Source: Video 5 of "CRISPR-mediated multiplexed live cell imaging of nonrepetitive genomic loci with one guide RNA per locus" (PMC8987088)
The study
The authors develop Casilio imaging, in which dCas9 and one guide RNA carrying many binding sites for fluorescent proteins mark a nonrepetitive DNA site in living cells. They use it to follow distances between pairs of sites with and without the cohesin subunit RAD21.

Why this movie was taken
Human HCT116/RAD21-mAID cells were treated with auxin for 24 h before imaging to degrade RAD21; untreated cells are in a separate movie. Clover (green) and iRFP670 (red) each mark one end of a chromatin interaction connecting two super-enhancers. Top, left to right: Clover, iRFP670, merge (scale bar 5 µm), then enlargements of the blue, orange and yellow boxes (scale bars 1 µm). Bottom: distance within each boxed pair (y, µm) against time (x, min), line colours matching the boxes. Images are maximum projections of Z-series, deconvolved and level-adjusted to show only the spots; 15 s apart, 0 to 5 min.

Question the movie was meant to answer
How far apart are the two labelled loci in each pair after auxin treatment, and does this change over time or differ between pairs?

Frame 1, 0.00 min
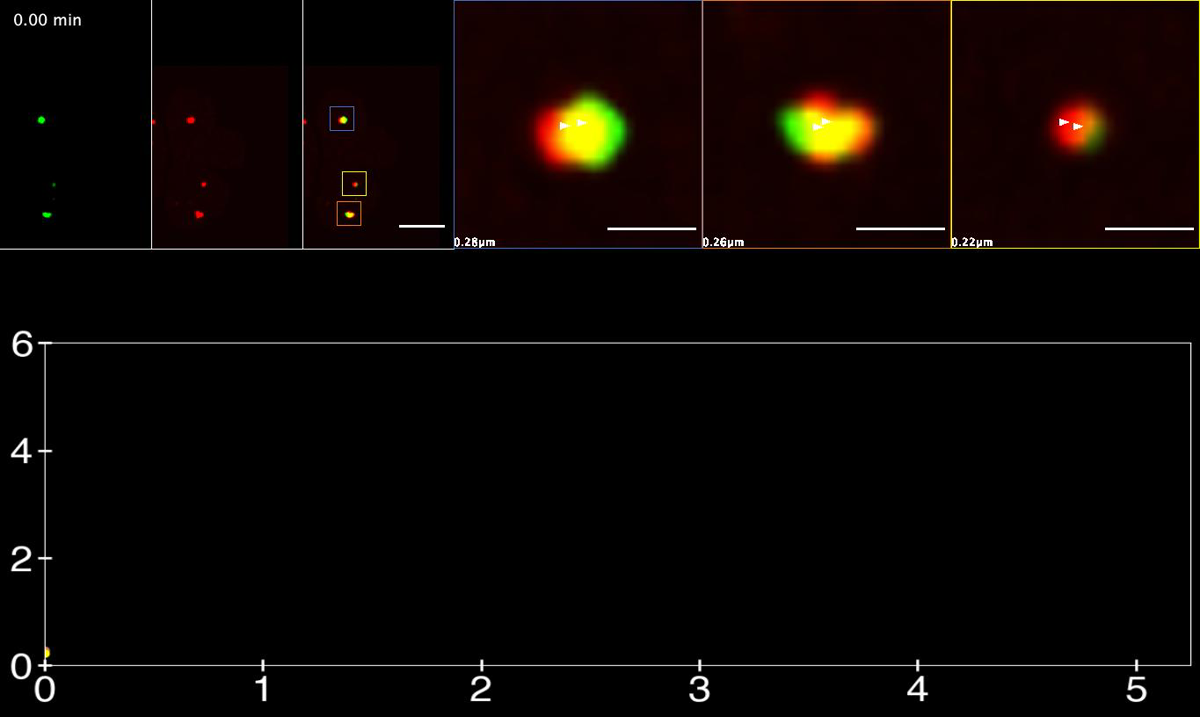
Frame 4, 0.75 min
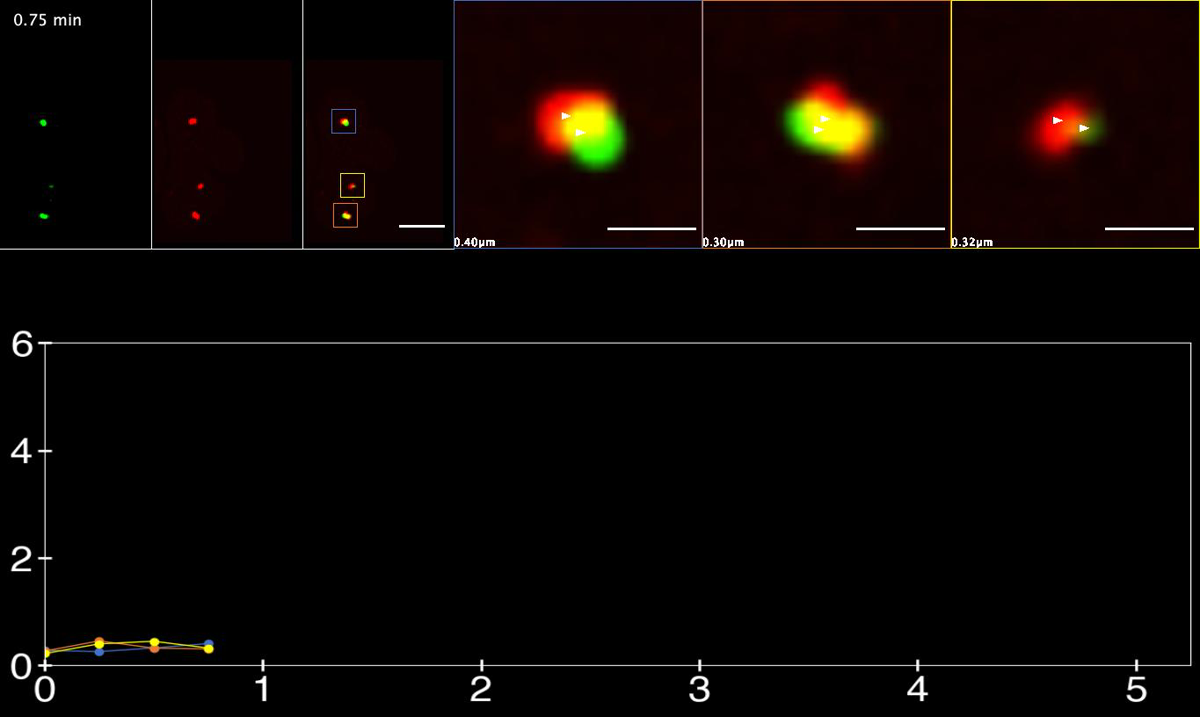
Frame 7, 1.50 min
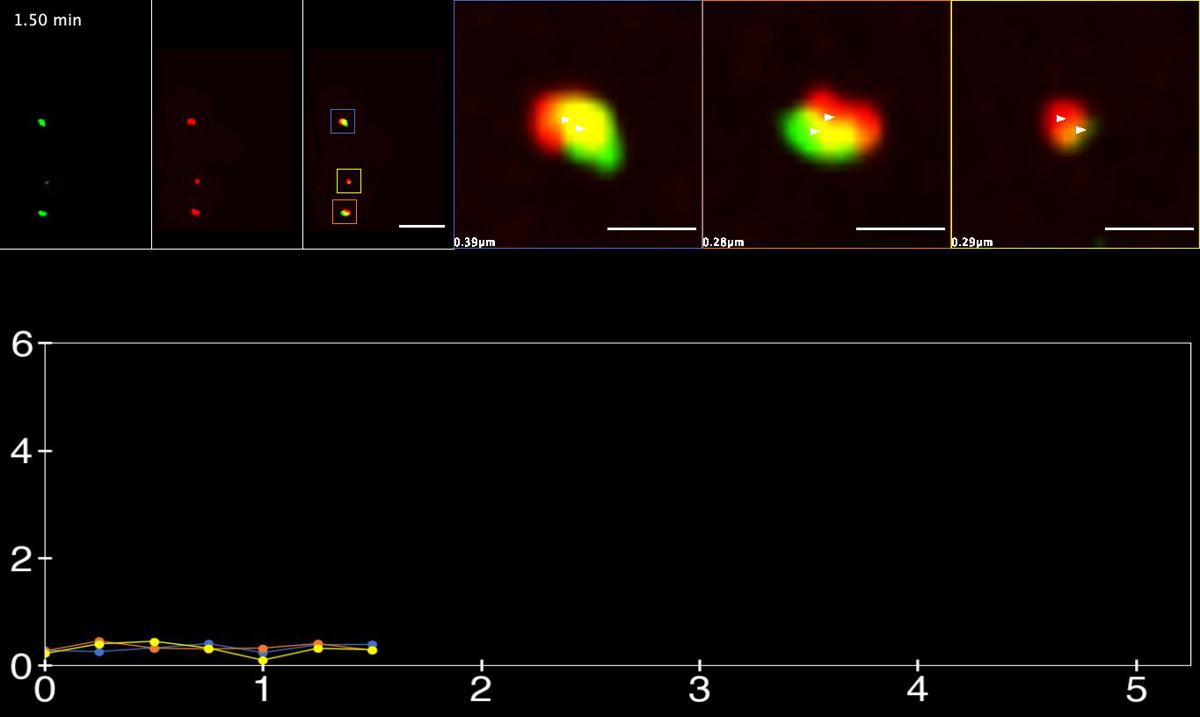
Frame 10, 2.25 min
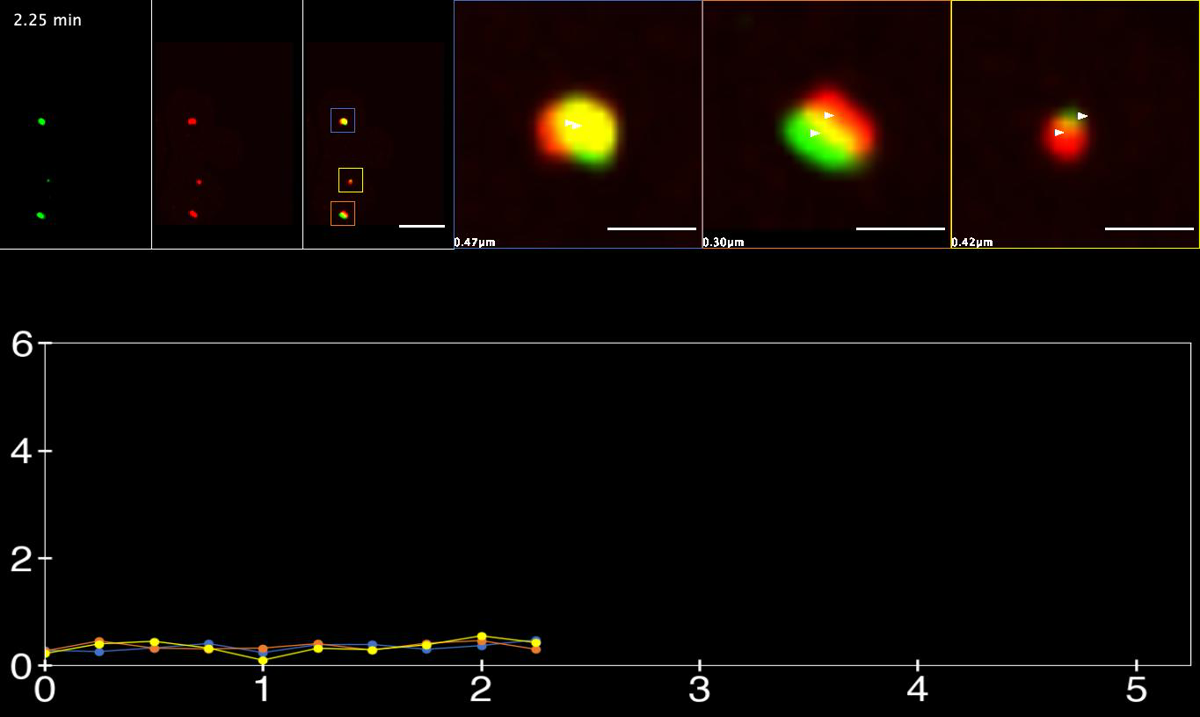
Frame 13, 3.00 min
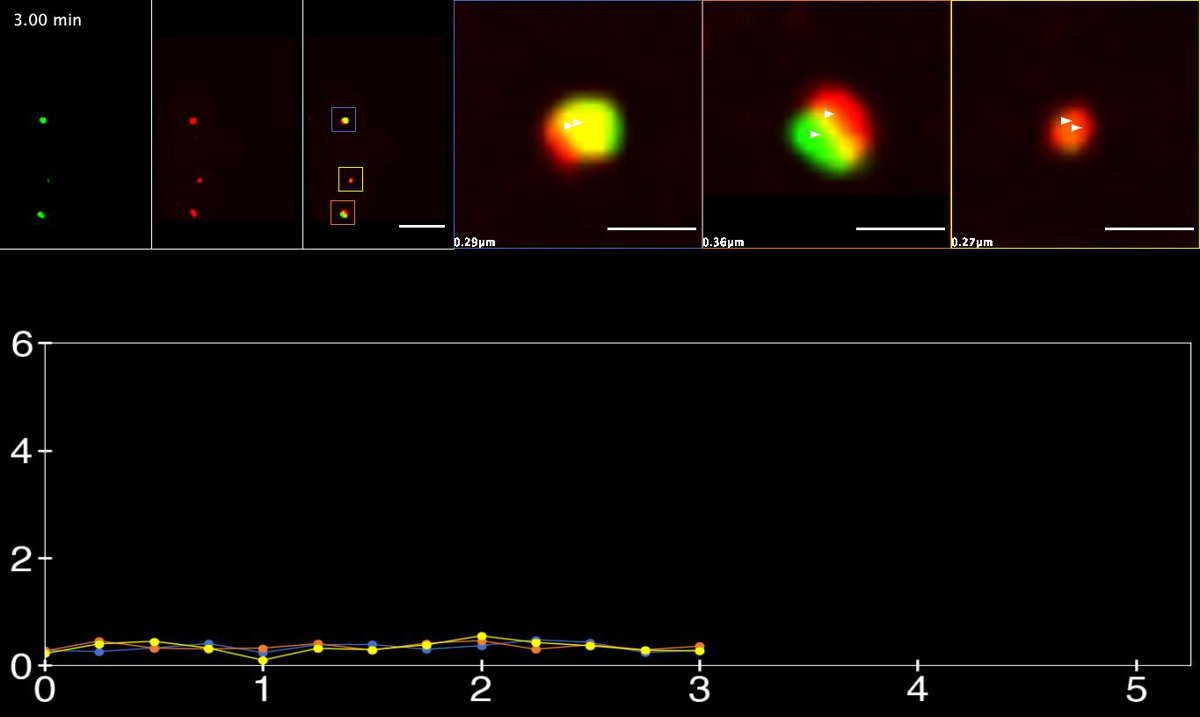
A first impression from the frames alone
Every visible copy stays closed at every time point after auxin. Frames: all 63 printed distances lie between 0.09 and 0.55 µm, and no copy is open. Established knowledge: cohesin loss in HCT116 RAD21-degron cells weakens most loops, but genome-wide contact maps show super-enhancers associating more strongly. Inference: if the contact were rare and transient, one of three copies would probably be found open. Uniform closure fits a stable cohesin-independent attraction, or a genomic separation short enough to be compact anyway. The notes give about 1.5-1.85 µm for the presumed untreated movie, so RAD21 loss might tighten this link. That comparison rests on one field per condition.

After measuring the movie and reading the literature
Super-enhancer pairs stay close without cohesin
In one field of cells that had lost the cohesin subunit RAD21 for 24 hours, all three boxed pairs of super-enhancers stayed within 0.55 micrometres for five minutes, which agrees with the closer spacing the paper already reports, although its full data also contain pairs that are far apart.

What could not be tested comes first: there is no second auxin movie of this locus, no per-pair data, no equal-distance control and no perturbation of candidate glue proteins. Cause and mechanism stay open.

Two super-enhancers on chromosome 6, about 8 Mb apart, carry green and red labels in cells without RAD21 for 24 h. The observation holds: 3 of 3 boxed pairs, 63 of 63 printed distances, lie between 0.09 and 0.55 µm, median 0.32. Projected centroids never exceed 0.43 µm. The same script finds the two untreated pairs of Video 4 open at 1.77 and 1.71 µm, so it could have seen opening.

Limits: my centroids follow the printed changes poorly for the blue pair (r=0.25). The orange pair's red spot is cut by the image edge in frames 15 and 17, when its distance drops to 0.14 µm; without orange frames 11-21, 52 readings give the same range and median. The yellow green spot is dim, and the wobble may be localisation error.

The interpretation is partly right. That RAD21 loss tightens this link is the paper's own result, median 1.24 to 0.57 µm over 27 and 25 pairs (Fig. 4h). A short genomic separation is wrong. Uniform closure does not extend beyond this field: treated distances average 0.76 µm and reach about 3.3. The two movies lie on opposite sides of their medians and exaggerate a twofold difference to about fivefold. The paper's p value treats repeated readings as the sample. Stable attraction is not demonstrated; the authors offered condensation as speculation. Increased super-enhancer contact in cohesin-depleted HCT116 is confirmed by reanalysis in PMC6988126, and hub mixing is known in mouse ES cells.

A caution: Fig. 4g shows a lobed Hoechst outline with three pairs. Cohesin-depleted HCT116 cells often form one multilobulated, usually four-copy nucleus, about 60% at 30 h. If this is such a nucleus, which is inferred, the movie compares a post-endomitotic nucleus with an ordinary one. IER5L pairs separating under the same treatment argues against this as sole cause, but it is untested.

Verdict: real, already in the source paper, overgeneralised as always closed. Next: split the 25 treated pairs by nuclear shape, or image at 6 h of auxin.

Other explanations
1. Short genomic separation: excluded; loci at about 151 and 159 Mb, untreated median 1.24 µm. <3%.
2. Altered nuclear state after 24 h auxin. Seen: a lobed Hoechst outline, three pairs, one lobe without spots. Whether it is one multilobed nucleus or touching nuclei is not settled. HCT116 RAD21-degron cells form one multilobulated, usually four-copy nucleus by endomitosis, about 60% at 30 h. Against as sole cause: IER5L separates under the same treatment. As contributor about 20%, as sole cause about 7%; untested.
3. Chance or choice of field: likely explains why this field is uniform (about 60%), because the treated population contains open readings. It does not explain the population shift.
4. Bleed-through or shared bright spot: <5% for blue and orange (different shapes and offsets; emission 525/50 and 700/75); about 10% for the dim yellow green spot. The competitor control was shown for IER5L only, not this locus.
5. Edge cropping: can explain the orange drop in frames 15-18, not the closeness.

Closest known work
PMC8987088 (opened): nearest; same locus, same direction, 25 treated pairs, with open outliers. Nothing in the first reader's main claim is left as new.
Rao et al. 2017 (PMC5846482; tried at a check, not in the open collection, not read): cited by the source for the contact gain.
PMC6988126 (opened): reanalysis finds more long-range super-enhancer contact in SCC1-depleted HCT116, also hepatocytes and HeLa; opposite in mouse ES cells. Polycomb pairs by FISH: contact only 2% to 5.6%.
PMC11319207 (opened): cohesin loss mixes Mediator hubs and clusters active genes in mouse ES cells; not this pair.
PMC7708632 (opened): HCT116 RAD21-degron cells become multilobulated after endomitosis; does not measure this pair.
PMC13553310 (search hit only, not opened): cohesin prevents mixing of euchromatic domains.

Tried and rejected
Common chromatic offset: directions differ. Short genomic distance: about 8 Mb. Compaction of all pairs by auxin: IER5L separates. Orange pair tightening: coincides with image edge. Stable versus rare contact from 63 readings: not decidable from three pairs over 5 min. My earlier wording that the paper reports closure for "most pairs" was withdrawn, because it plots measurements, not pairs. One script printed nothing (redone in 15); one label crop missed (redone in 16).

